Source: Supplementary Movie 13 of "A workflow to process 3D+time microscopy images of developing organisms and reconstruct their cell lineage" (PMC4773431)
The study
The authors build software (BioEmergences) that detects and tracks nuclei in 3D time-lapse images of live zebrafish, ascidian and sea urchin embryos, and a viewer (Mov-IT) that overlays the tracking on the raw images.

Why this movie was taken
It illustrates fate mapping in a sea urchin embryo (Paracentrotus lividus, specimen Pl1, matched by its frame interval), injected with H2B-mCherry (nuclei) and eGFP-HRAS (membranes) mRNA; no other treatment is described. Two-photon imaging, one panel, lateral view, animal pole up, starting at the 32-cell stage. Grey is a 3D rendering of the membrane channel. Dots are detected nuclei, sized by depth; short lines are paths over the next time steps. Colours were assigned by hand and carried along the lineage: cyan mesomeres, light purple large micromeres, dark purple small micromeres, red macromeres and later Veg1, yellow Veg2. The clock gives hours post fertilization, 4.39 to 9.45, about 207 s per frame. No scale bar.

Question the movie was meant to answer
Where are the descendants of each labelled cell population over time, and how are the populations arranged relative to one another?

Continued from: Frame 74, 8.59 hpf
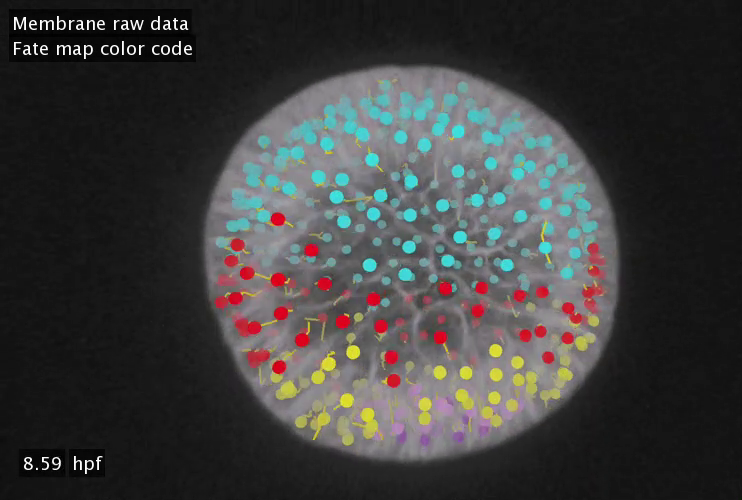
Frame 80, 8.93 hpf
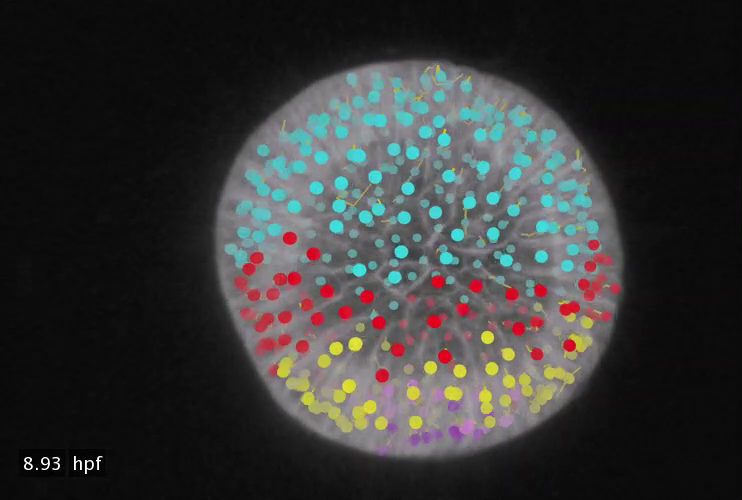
The tenth cleavage reaches front Veg1, then quietens on the leading flank while other regions divide or prepare to. The arched front Veg1 cell becomes nearly circular by 8.64–8.70 hpf and separates its nuclei animal–vegetally by 8.76 hpf, as forecast, stacking another Veg1 tier within the sheet. Its rounded outline gives way to straighter boundaries by 8.87–8.93 hpf, again fitting post-mitotic re-adhesion.

Veg2 keeps dividing on the vegetal flank: further nuclei reach the outer surface by about 8.70 hpf, close pairs appear there, and the nuclei draw inward by 8.82–8.93 hpf. Veg1 paths on that flank have shortened, suggesting those cells are entering interphase. On the opposite flank the round is only beginning: Veg1 paths turn outward from 8.82 hpf and one nucleus lies at the surface by 8.88–8.93 hpf.

From 8.82 hpf, outward paths also appear among mesomeres near the animal pole, and some nuclei enter the formerly nucleus-free band by 8.93 hpf. They are probably moving apically before mitosis, so the animal cap lags the leading Veg1 flank. About eight small micromeres remain vegetally. One large-micromere marker lies level with front Veg2 at 8.70–8.88 hpf and then fades; overlap in depth or a tracking error is likelier than ingression, which is not otherwise visible.

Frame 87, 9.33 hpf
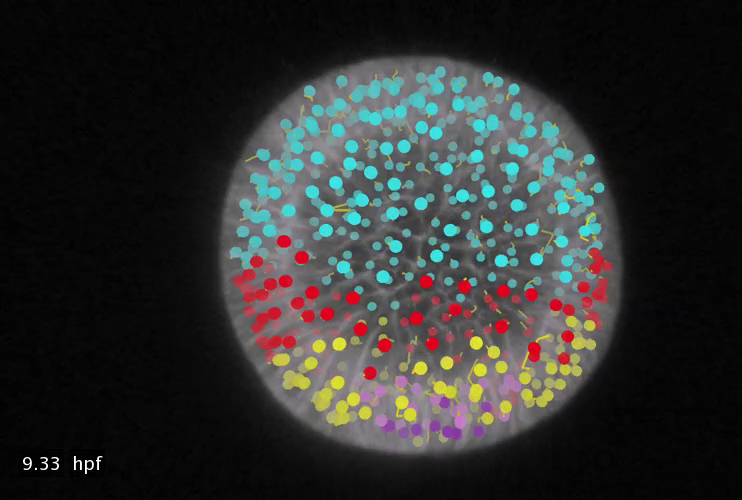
The tenth cleavage now works through the lagging flank and the mesomeres. On the flank opposite the one that led, Veg2 nuclei move to the outer surface and their resolved number rises by 9.05–9.10 hpf, and a Veg1 cell bordering them divides animal–vegetally by 9.10 hpf, about three-quarters of an hour after Veg1 on the leading flank. A mesomere just above Veg1 on the lagging flank divides animal–vegetally by 9.33 hpf. Near the animal pole, nuclei approach the outer surface at 8.99–9.05 hpf, then mostly sit deeper again by 9.33 hpf, fitting apical mitosis and return, though crowding hides most sisters. Long zigzag paths among front mesomeres probably include tracking errors, since those nuclei barely move.

Most front Veg1 and Veg2 cells remain single, as expected in interphase. Near the Veg2 border, two Veg1 nuclei that were already separate come close together at 9.28 hpf, so the pair is not new sisters.

The flattened vegetal flank rounds out, probably through post-mitotic re-adhesion and blastocoel pressure. Small micromeres shift slightly inward but remain about eight, with large micromeres around and above them. A companion section movie with the same clock shows five descendants of one large micromere by about 9.1 hpf, all still in the vegetal wall, so some large micromeres have divided again without ingressing. Front cells of every lineage drift sideways together, suggesting slight whole-embryo turning rather than rearrangement; embryos of this species start rotating by cilia at about 9 hpf [PMC9664562].

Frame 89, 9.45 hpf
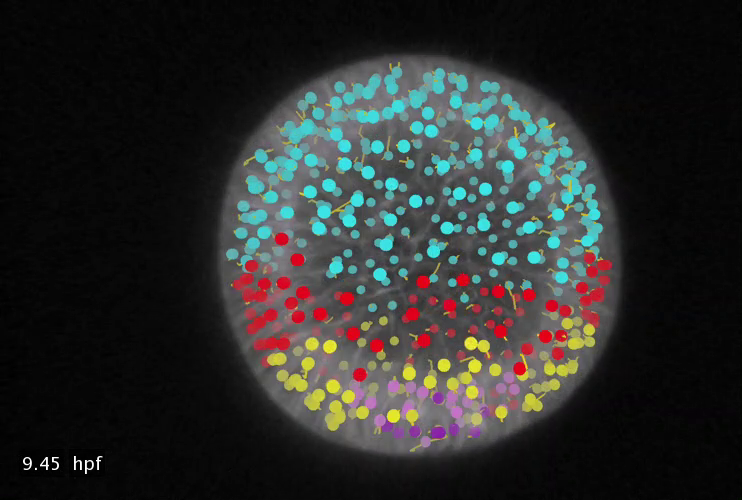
The embryo ends the movie as a single-layered blastula, with a few late divisions and no sign of ingression. Of the two close Veg1 nuclei near the Veg2 border, one draws apart by 9.39–9.45 hpf, and a third nucleus appears vegetal to the pair at 9.45 hpf. This fits a late, mainly animal–vegetal Veg1 division; a nuclear rendering of the same stage shows condensed chromosomes in this region just before. On the same flank, some outlying mesomere nuclei draw back inward, as expected after mitosis, while long paths suggest neighbours still lag.

One large-micromere nucleus now lies at the outer vegetal edge, perhaps moving apically before division. Ingression would carry it inward instead. Small micromeres remain about eight, clustered nearby.

Each lineage has stayed contiguous: mesomere descendants cover the animal half and slightly beyond, Veg1 forms a belt below, and Veg2 surrounds the micromeres. Veg1 and Veg2 interlock slightly at their border, probably because oblique and vertical divisions placed daughters there. Thus oriented division within an adherent sheet has largely preserved the 32-cell order.

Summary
The embryo builds a single-layered blastula by dividing within an adherent sheet, so cells largely keep the animal-to-vegetal positions inherited at the 32-cell stage (4.39 hpf). Macromeres split mainly vertically into Veg1 and Veg2 at about 4.73–4.91 hpf. Further rounds began near 5.25, 5.94, 6.8 and 8.2–8.3 hpf, so the gap between rounds grew from roughly 30 to 85 minutes. The rounds also spread out: the ninth ended with a late mesomere at 8.01 hpf, and the tenth was still finishing at 9.45 hpf. Micromere lineages lagged; small micromeres went from four to about eight near 6.00 hpf, then showed no clear increase, matching their known pause [PMC4621380].

Cells repeatedly rounded, divided and flattened, probably through changing cortical tension and adhesion. Nuclei approached the outer surface before many divisions and returned afterward. Loosely fitted blastomeres (4.39) became a scalloped sheet (6.00), then a smooth columnar wall with a nucleus-free outer band by 7.95 hpf. Signalling between layers is known from other work and was not imaged. The movie ended at 9.45 hpf without visible ingression; a companion section movie with the same clock also shows one cell layer around an empty vegetal blastocoel.

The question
The movie answers clearly for the broad order of the populations and partly for exact cell positions. Mesomere descendants cover the animal half and slightly beyond, Veg1 forms a belt below, Veg2 lies beneath it, and the micromeres occupy the vegetal pole. This order is present at 4.39 hpf (before Veg1 and Veg2 separate), 6.11, 6.98, 8.36 and 9.45 hpf. Small micromeres lie at the vegetal edge at 8.36 hpf and remain clustered there at 9.45 hpf, with large micromeres mainly around and above them. The Veg1–Veg2 border is slightly interlocked. Overlapping depths, crowded nuclei and possible tracking errors limit exact counts, especially of large micromeres after 6.8 hpf, and final fates lie beyond the movie.

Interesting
1. Division timing varies by region within a lineage. In the ninth and tenth rounds one flank's Veg1 doubled early (about 6.86–6.92 and 8.30–8.36 hpf), the front followed, and in the tenth the opposite flank's Veg1 was still dividing at 9.10 hpf. In the seventh round that opposite flank had rounded first, so the order is not fixed. This could reflect early dorsal–ventral differences or inherited clone timing. The pattern is fairly certain, the cause is not; uneven light exposure is possible. Imaging rotated embryos at lower laser power, then mapping *nodal* expression, would test this.

2. Front Veg1 daughters lay mainly sideways in the seventh round, but later divisions mixed sideways, oblique and vertical axes (6.17–9.10 hpf). Only some daughters border Veg2, which could bias Veg1 toward endoderm or ectoderm. I am confident in the mixed axes, but fate is a guess. Spindle angles could be compared with cell shape and later fate markers, and divisions reoriented by compression.

3. Nuclei shift outward before mitosis, resembling interkinetic nuclear migration in other epithelia. Confidence is moderate because this is a projection, although the companion section shows cells rounding within the wall at these times, some against its outer surface. Optical sections with nuclear and cell-cycle markers, plus brief microtubule or actomyosin inhibition, would test it.

